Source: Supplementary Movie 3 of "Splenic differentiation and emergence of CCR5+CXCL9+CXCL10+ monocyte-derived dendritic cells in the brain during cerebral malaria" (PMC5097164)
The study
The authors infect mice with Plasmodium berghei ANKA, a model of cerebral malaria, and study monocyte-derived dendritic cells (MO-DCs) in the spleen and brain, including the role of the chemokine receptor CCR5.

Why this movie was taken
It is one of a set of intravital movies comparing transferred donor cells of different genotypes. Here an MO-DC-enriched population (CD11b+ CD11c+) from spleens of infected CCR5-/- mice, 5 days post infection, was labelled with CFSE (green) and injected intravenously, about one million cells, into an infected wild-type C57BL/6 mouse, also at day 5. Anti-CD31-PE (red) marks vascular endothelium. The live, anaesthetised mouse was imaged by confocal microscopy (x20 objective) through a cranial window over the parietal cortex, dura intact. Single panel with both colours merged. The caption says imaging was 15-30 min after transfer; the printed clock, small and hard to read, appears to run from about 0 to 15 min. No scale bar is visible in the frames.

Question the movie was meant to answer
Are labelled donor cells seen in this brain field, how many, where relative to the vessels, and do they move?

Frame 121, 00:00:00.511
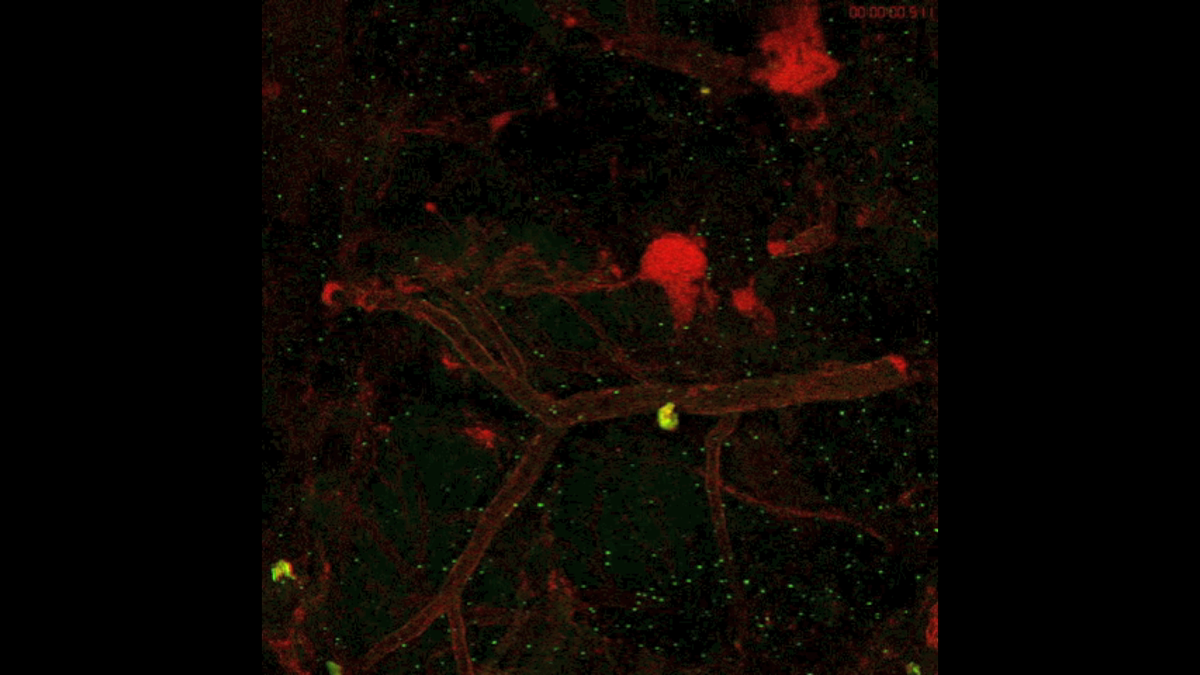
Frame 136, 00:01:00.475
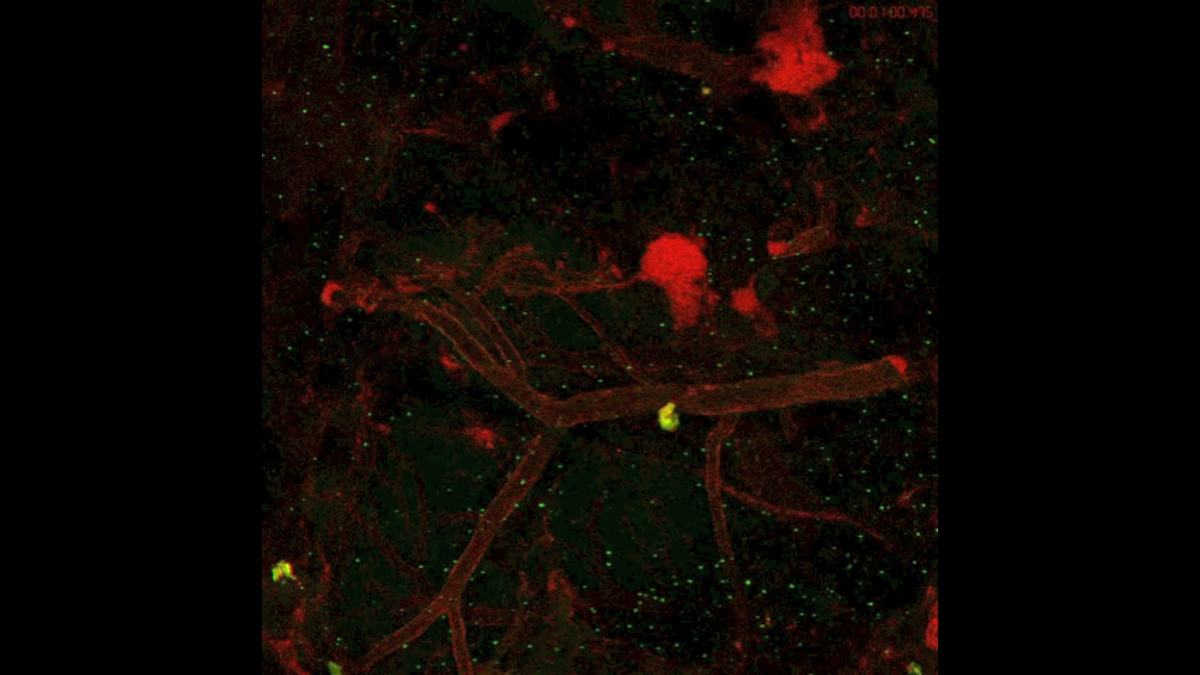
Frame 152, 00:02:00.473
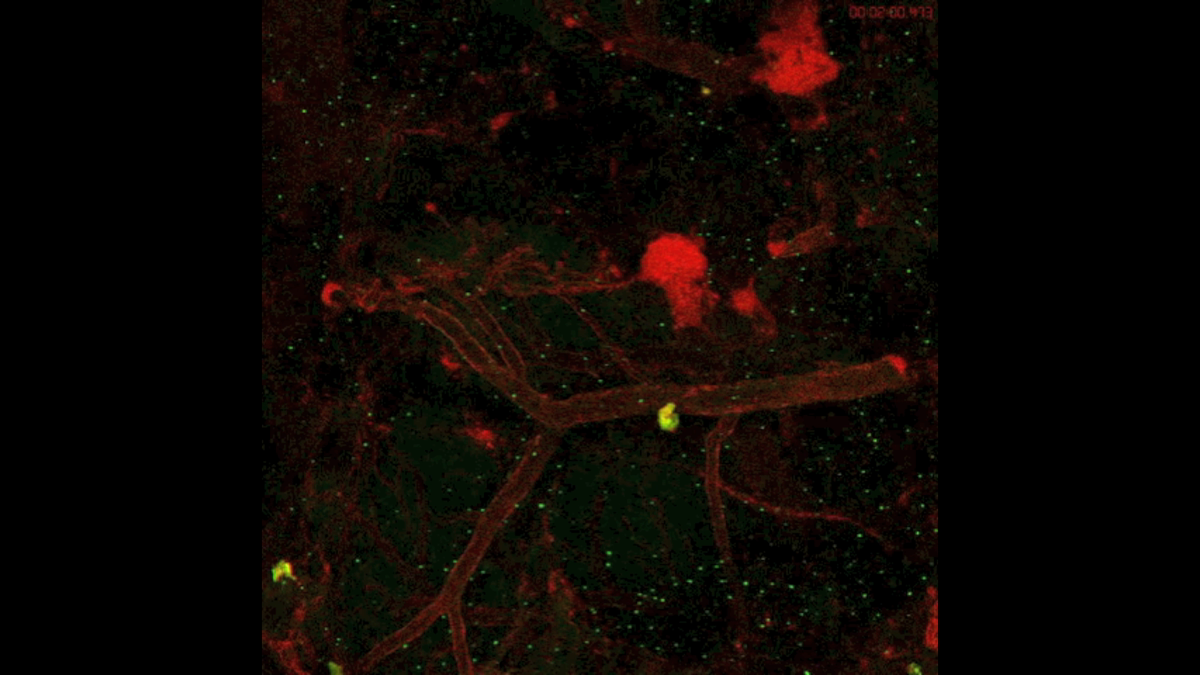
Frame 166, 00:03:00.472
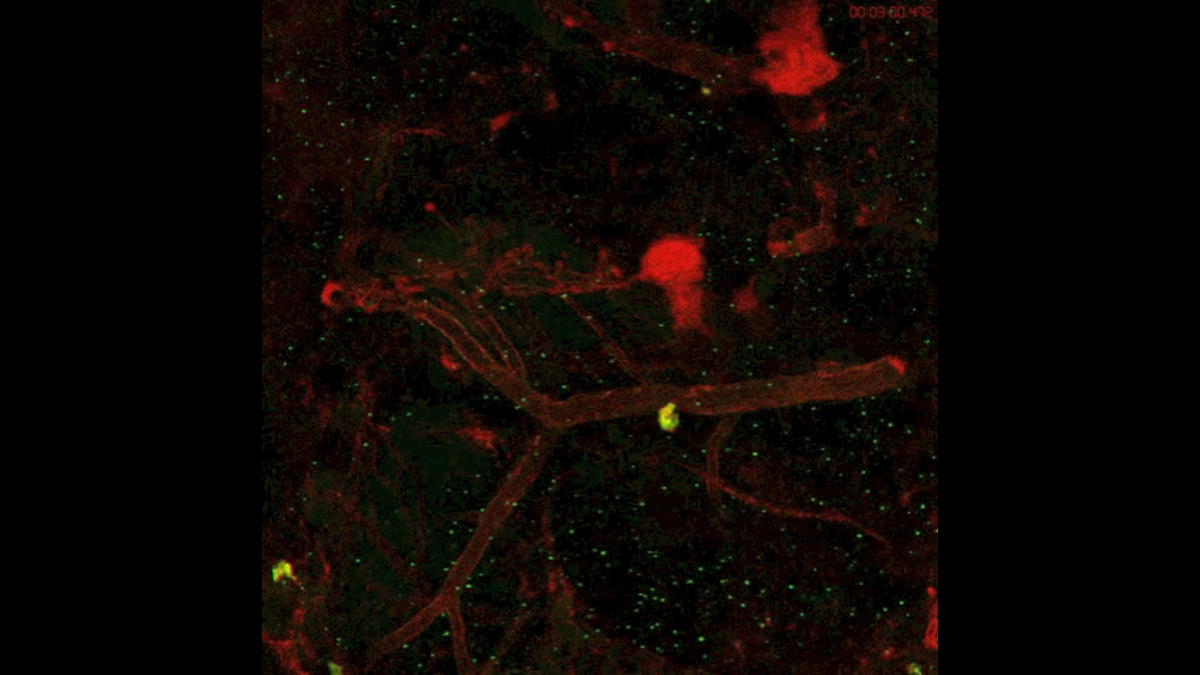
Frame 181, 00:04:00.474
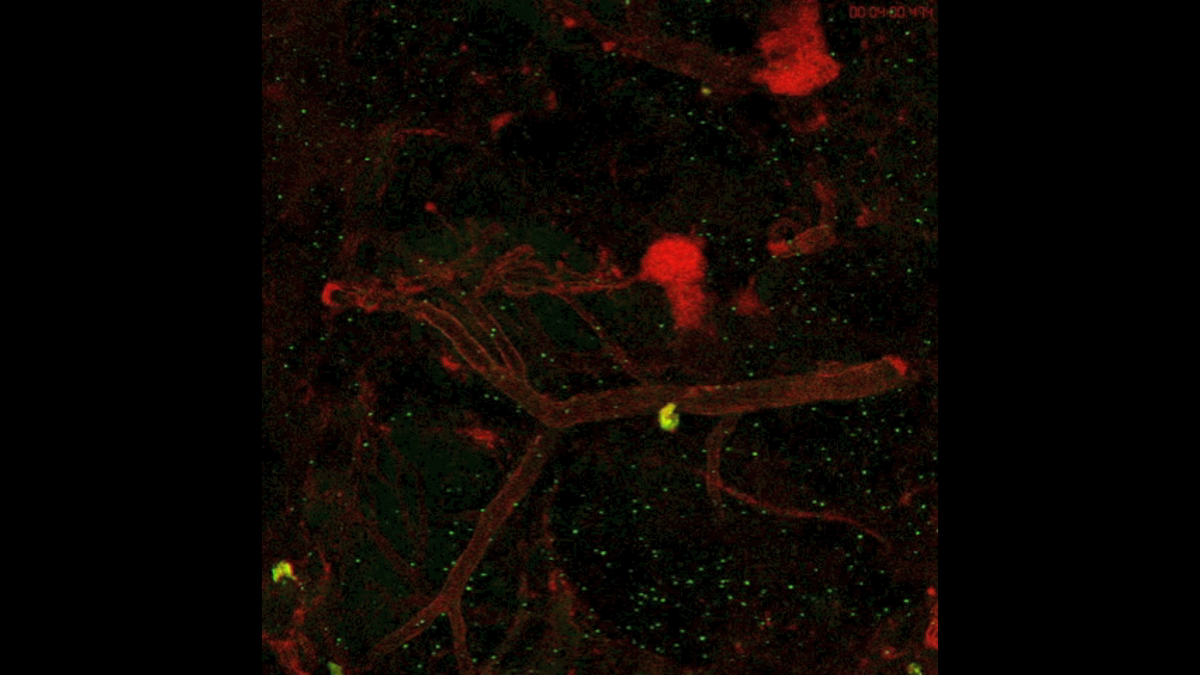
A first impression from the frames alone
Long CFSE-positive transit streaks are absent here although they are frequent in the CCR5-sufficient movies. Frames: sixteen one-minute images show only a few faint, short bodies in line with fine vessels. The notes record about 50 long streaks in each of the two CCR5-sufficient movies filmed at the same rate, and five and three in two other CCR5-/- movies. Inference: CCR5 may affect more than firm arrest. The lower number of streaks could reflect fewer cells in circulation or less slow rolling, for example through trapping in lung, liver or spleen, or poorer donor viability. A deficit in transit would come before capture by brain endothelium and would change how the low arrest count is read. Dose, perfusion, depth and vessel type also remain possible.

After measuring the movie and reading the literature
Long cell streaks missing here, cause unresolved
None of the 16 images of this movie shows the long streaks left by labelled cells moving through brain vessels, although 102 such streaks appear in the two comparison movies; short-lived green dots still appear inside its vessels, and the movies cannot say whether vessel type, blood flow, cell dose or the missing receptor is the reason.

The claim is that donor cells lacking CCR5 also pass through the malarial brain less often, because the long green streaks of moving cells are missing here.

The test that would decide this, equal passage in matched vessels with known flow and blood counts, cannot be run on these files, and the substitute I tried came out against my first reading. I had thought that Movie 3 simply shows the wrong vessels. Matching wide vessels on red brightness predicts about 47 streaks where none are seen, though brightness is a poor guide to vessel type. Among hand-drawn bright-walled vessels, the first set predicted 1.5 streaks, but it omitted a Movie 1 vessel with seven. With that vessel and two others the expectation is 3.0 (P=0.05), or 5.1 (P=0.006) with the small bundle. Vessel type is therefore a partial and unproven explanation.

What is seen is firm. Movie 3 has 0 streaks in 16 images; wild type has 49 in 15 and 53 in 16; the other distinct knockout movies have 8 and 3. Wild-type streaks pasted into Movie 3 are recovered in 277 of 306 trials. Movies 4 and 5 are one file, so this is three knockout fields against two.

Missing streaks do not mean empty vessels. Transient dots appear in the trunk in 15 of 16 images, four times as densely as in tissue, with none in the brighter red blob. Their lumen density, 45, is below both wild-type values for bright-walled vessels, 90 and 52, but well above zero. That dots are fast cells and streaks slow ones is inference. It fits published work placing rolling monocytes in venules and sparing arterioles, and 54 of 102 wild-type streaks lie only in the vein-like vessels I drew, 5 only in the first bright-walled set and 43 in neither or both.

A CCR5 effect is not excluded. In the two knockout fields with vein-like vessels, streaks are about six-fold rarer than in wild type. However, those fields are low in static specks too, so dose or labelling may explain it, while dots in the Movie 6 vein, 46, are not far below wild type, 71 and 66.

The paper plots fewer CCR5-/- cells per field (Fig. 9d) without separating passing from arrested cells. Movie 3 sits oddly with that plot: about 325 specks per image, as in wild type (322 and 326), though whether all are cells is unknown. What is new is only the streak count; its cause is open.

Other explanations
1) CCR5 loss lowers circulating or slow-rolling cells (about 20%). For: streaks fall in 3 of 3 CCR5-/- fields; vein-like vessels give 5 streaks in 7.0 units in Movies 4 and 6 against 54 in 12.6 in WT, bright transients 7.1 and 4.4 against 37.7 and 24.4. Against: Movie 3 lumens still carry dots, 44.9 against 89.9 and 51.8, below both WT fields but not absent; Movie 6 vein-like core dots, 45.9, are not far below WT 70.6 and 65.6; only 3 against 2 fields. 2) Dose, labelling or viability of individual mice (about 20%). For: Movies 4 and 6 are low in static specks too. Against: Movie 3 is not. 3) Local perfusion, depth or window damage in Movie 3 (about 20%). For: red leak-like patches and few visible capillaries. Against: lumen dots change every minute; sensitivity is adequate. 4) Dots are noise: unlikely, 0 events in the red blobs of Movies 3 and 2, but 37 in the red patch of Movie 1, which overlaps a vessel; the dark-event control is uninformative because green is near its floor.

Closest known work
PMC5097164 (source, passages opened): fewer CCR5-/- donor cells per brain field; left as new is only that long transits are also fewer, 0, 8 and 3 against 49 and 53. PMC4102563 (passages opened): monocytes roll and adhere in brain venules in PbA infection, rolling cells slower than free flow; endogenous cells, no CCR5-/- transfer in the passages read. PMC4256476 (passages opened): leukocytes roll, crawl and arrest in postcapillary venules, arterioles unrestricted; not CCR5. PMC3118350 and PMC4222339: search results only, not opened.

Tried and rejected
Repeated frames: by design, reduced to 15-16 images. Movies 4 and 5 as independent: rejected, identical. Poor sensitivity: rejected, 277 of 306 recovered. Drift: about 1 px, corrected. My first claim that vessel type accounts for the zero (P=0.23): weakened by the omitted streak-bearing vessel (P=0.05 or 0.006) and by brightness matching (46.7 expected). Automatic dim/mid/bright split: streaks not confined to dim vessels, 10/22/8 and 24/14/8. Dark-event control: uninformative. Poisson values assume independent streaks, but streaks cluster, so they overstate certainty. Vein-like masks were drawn after seeing the streak map. Speeds not attempted.

